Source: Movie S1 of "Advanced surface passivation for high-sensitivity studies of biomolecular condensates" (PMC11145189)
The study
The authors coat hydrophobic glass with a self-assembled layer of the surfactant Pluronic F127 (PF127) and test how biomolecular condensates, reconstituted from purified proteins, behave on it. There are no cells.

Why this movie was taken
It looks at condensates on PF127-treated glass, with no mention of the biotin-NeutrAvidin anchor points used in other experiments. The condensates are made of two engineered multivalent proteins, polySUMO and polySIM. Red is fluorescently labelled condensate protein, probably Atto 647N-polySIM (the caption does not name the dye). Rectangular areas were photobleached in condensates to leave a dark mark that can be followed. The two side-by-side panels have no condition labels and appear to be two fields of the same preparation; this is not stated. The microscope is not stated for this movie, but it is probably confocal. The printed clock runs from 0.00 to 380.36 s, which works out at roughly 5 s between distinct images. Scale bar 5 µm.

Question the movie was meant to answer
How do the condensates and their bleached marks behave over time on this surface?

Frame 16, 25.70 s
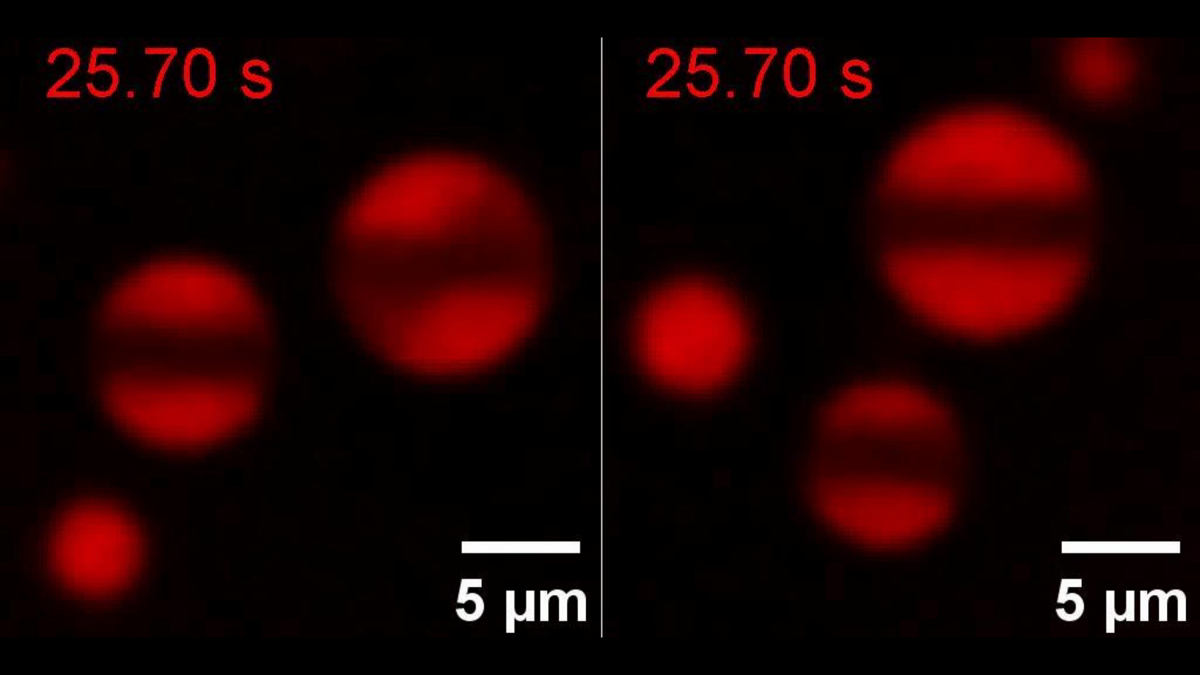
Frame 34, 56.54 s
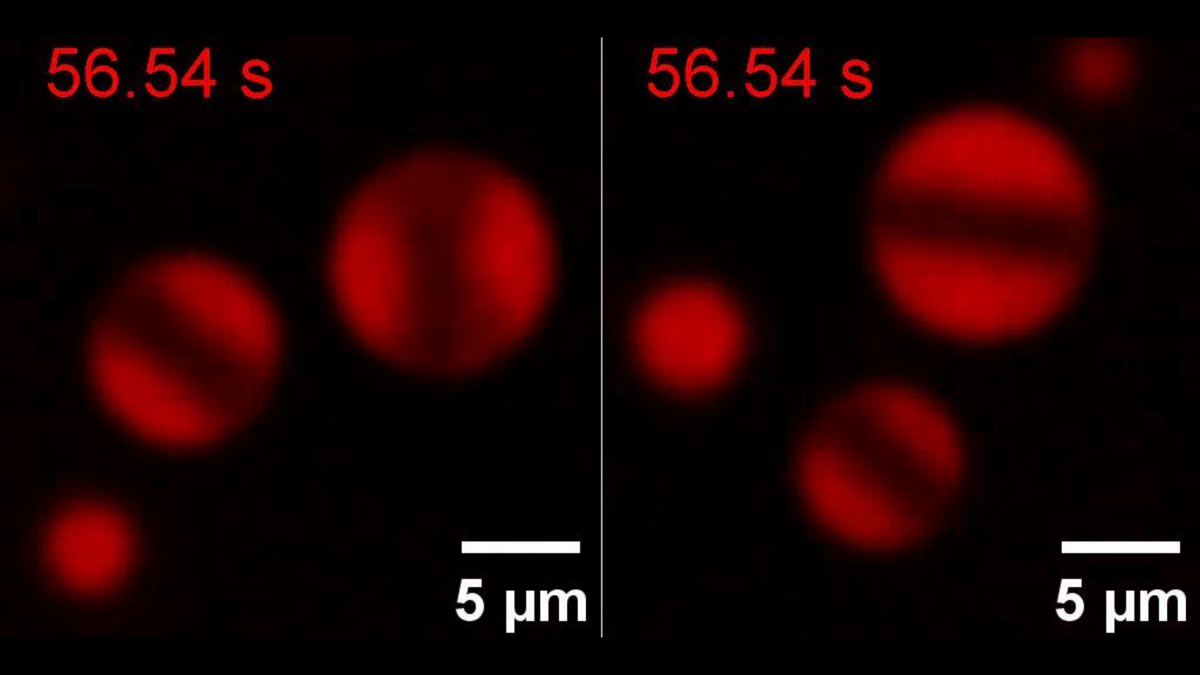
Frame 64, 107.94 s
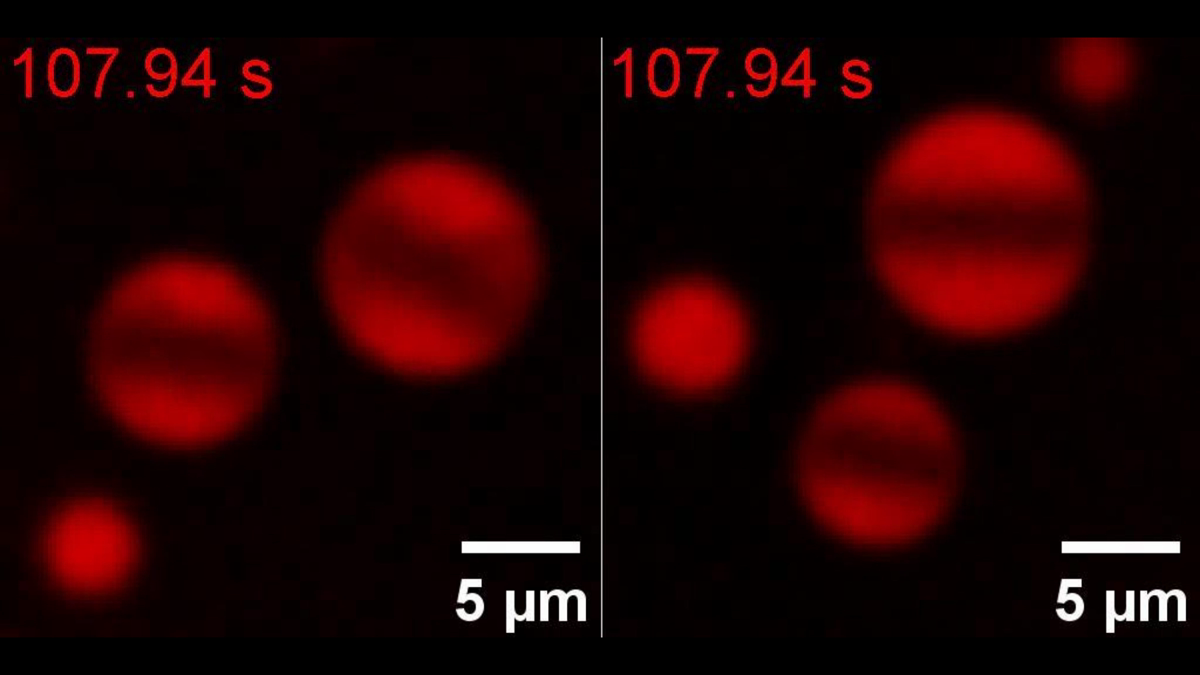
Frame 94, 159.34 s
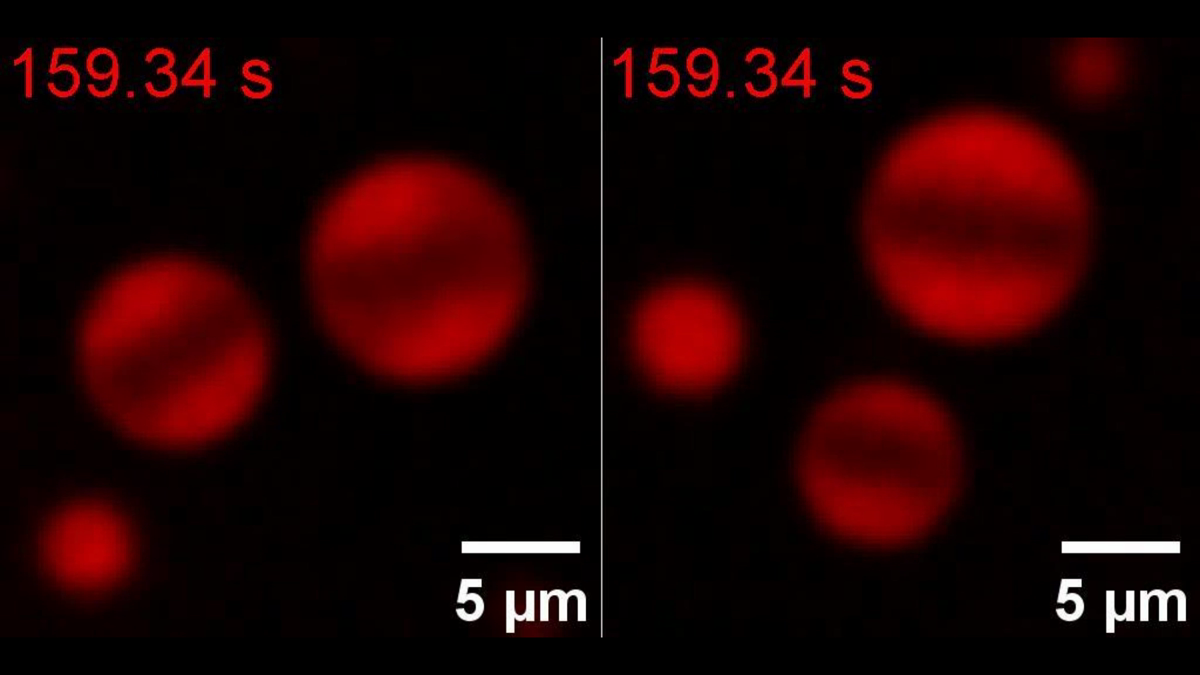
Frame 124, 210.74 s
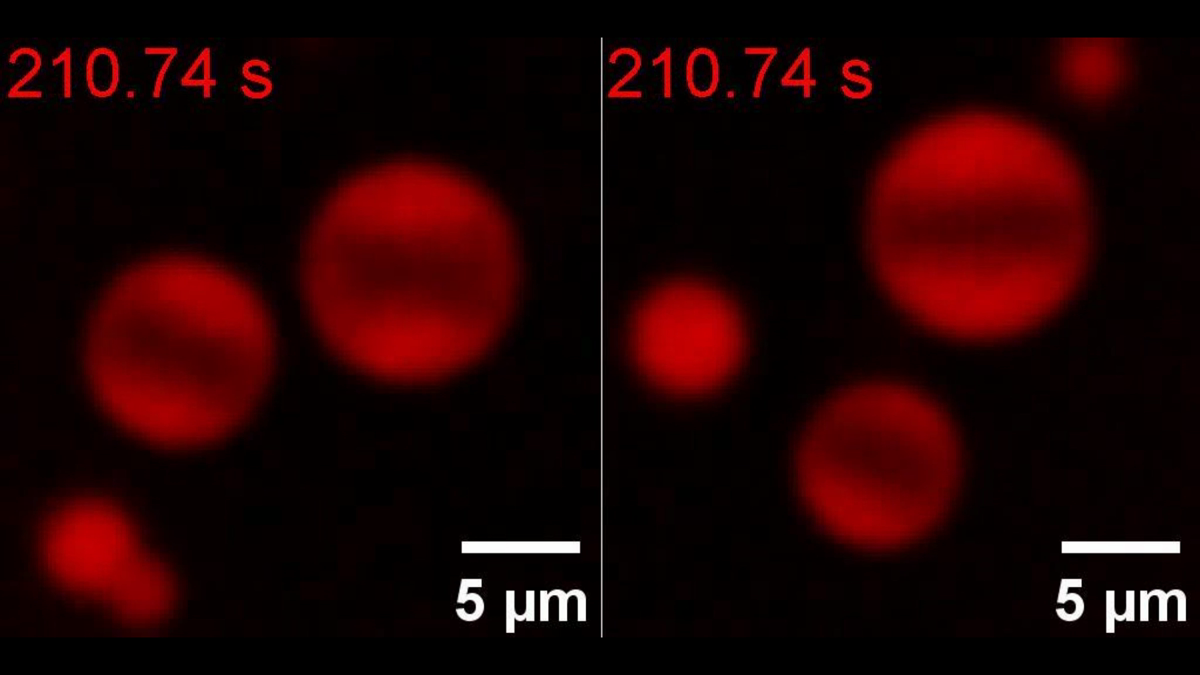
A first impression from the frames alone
Condensates spin about the vertical axis without visible rolling, while their centres stay confined. Frames: the largest turns through hundreds of degrees in the plane, yet its centre stays within roughly 1–1.5 µm, and its bleached slab stays recognisable as a band. Established knowledge: for a free sphere, rotational and translational diffusion are linked through its radius; turns of about 25° per 5 s would accompany centre steps of around 2 µm if one thermal-like bath drove both. Inference: rotation is excessive while translation is suppressed, so neither low viscosity nor drag alone explains both. Repeated tumbling about the band's long axis should have swung the slab into the image plane and darkened the section, which is not seen; rolling about the band's normal would be invisible. A small contact that permits spin but resists rolling and sliding fits, as does a flattened droplet turning on a lubricating PF127 layer.

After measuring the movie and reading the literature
Nearly stationary protein droplets spin in place
Four marked protein droplets on a slippery coating turned in place far more than their tiny sideways movement would predict, without visibly tumbling, and one of the four turned faster than thermal jostling allows and kept one direction for about two minutes.

What cannot be tested here comes first. There is no third rotation axis, no marked droplet at any anchor density, no flow tracer and no view of a contact. The one test for a pivot, an orbiting centre, was negative. The cause of spin is therefore inference.

What is seen is firm. Droplets carrying a dark bleached band turn in place. In 4 of 4 marked droplets rotation exceeds what their translation would predict, by 42 to 214 times. The large left droplet turns 25° rms per 5.14 s while its centre steps 0.28 µm; its medium neighbour turns 16° with 0.13 µm. Angle error is under 1°. In 4 of 4 the band stays narrow, limiting visible tilt to about 30°, whereas tumbling at the spin rate never kept tilt below 35° in 2000 simulations. But thermal rolling at a wall would stay hidden in about a fifth of runs, and the small travel implies little rolling. No tumbling at the spin rate is shown; special resistance to rolling is not.

Spin differs among droplets. Two of four exceed the thermal value in water (11.9 and 3.2 times), one matches it, one is below. Only one of four, the large left droplet, holds a direction: 22 of 24 turns at 257-380 s, surviving correction for choosing the window. Earlier it seems to have turned the other way, so there is no fixed handedness.

Movie S2 gives a translation control. Four of four tracked unanchored droplets diffuse at 0.42-0.50 of the free value, while droplets on 1 µg/ml or more anchor protein barely move. S1 droplets lie in between, including two small ones close to S2 sizes. Local sticking that still permits spin fits best (55%). Against it, the spot density and contact angles in Figs 1 and 2 give too few spots, especially under small droplets, and sticking cannot power spin.

The paper says condensates 'move and rotate freely' and shows what looks like this same spinner in Fig. 4F. I found no axis, rate or comparison with translation in the passages, figures and supplement examined. The nearest paper opened, PMC12262706, reports persistent rotation of untethered FUS condensates, stopped by tethers. Rotation of condensates is thus known. What is added is its separation from translation in four droplets, and a directed, superthermal spin in one. Three-dimensional tracking of asymmetric marks, with tracer beads, would decide.

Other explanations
1. Droplet flattened over a broad contact, turning on a lubricating layer, no specific spot (25%). For: finite contact angle; would block rolling. Against: the two large droplets, similar in size, differ about 9-fold in turn size; unanchored S2 droplets slide freely, though S2 tracked droplets are smaller (R ≤2.0 µm), so a size effect in the largest is not excluded.

2. Thermal sphere near a wall, nothing else (5% for all four). For: right medium spin equals thermal (0.95); thermal rolling at 4.1°/step stays under 25° in 22% of runs, so lack of rolling alone does not exclude it. Against: translation too small in 4 of 4; spin too fast in 2 of 4; direction held in 1 of 4.

3. Flow, evaporation or vibration as the torque source (about 35%). For: sustained direction; only about 70 kT of torque needed (inference). Against: left neighbours' turns (r = 0.03) and steps are uncorrelated; no tracer test possible.

4. Laser heating or bleaching, or droplets fusing on top (about 15% each as torque source). For: fastest spin follows the bleach. Against: three other bleached droplets do not show it; directed spin returns 230 s later. Untested.

5. Artefact of clock, angle fit or focus (5%). Angle error <1°. Fig. 4F uses the same 5 s steps. Fusion tau 27.5 s is shorter than roughly 45-50 s in Fig. 3F at its smallest sizes (by eye; the droplets here are unequal), a mismatch that could mean a twofold clock error; superthermal spin survives this, and the rotation/translation ratio is unaffected.

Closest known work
PMC12262706 (opened, passages; 2025 preprint): nearest. Untethered FUS condensates translate and rotate; maximum rotational amplitude about 73°, called 'highly persistent'; tethers cut it to about 6°. Same: whole-condensate rotation, persistence, suppression by anchoring; it also names thermal Marangoni convection as a possible contributor. Different: internal beads, 20-100 ms imaging. Left as new, as far as those passages show: spin with translation pinned (4 of 4 droplets), and minutes-long directed spin above thermal (1 of 4).
PMC11145189 (source, opened in passages): reports rotation and movement qualitatively.
PMC10888978 (its preprint), PMC10336088 (optically driven spinning colloids), PMC6187709 (tethered particle motion), PMC10993404 (rolling friction of microparticles): search results only, not opened.

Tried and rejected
Angle noise: rejected (0.2-0.7°). Repeated or spliced frames: threefold repeats only. Common drift or flow: left neighbours uncorrelated. Isotropic tumbling at the spin rate: rejected by calibrated simulation. Wall drag alone: S2 unanchored droplets reach 0.42-0.50 of free D, S1 marked ones 0.004-0.08.
Came out against my reading: no off-centre pivot orbit; directed spin only in 1 of 4, and no net handedness over the movie (34 of 69 turns); spin not above thermal in 2 of 4; Fig. 1C contact angle makes spots too rare; fusion faster than Fig. 3F suggests; thermal rolling is often undetectable (22% of runs). The early 14 of 14 run is not relied on, as 3 steps may be aliased. Automated aspect ratios at 308-329 s were wrong (merged with a neighbour) and were left out of the fusion fit.

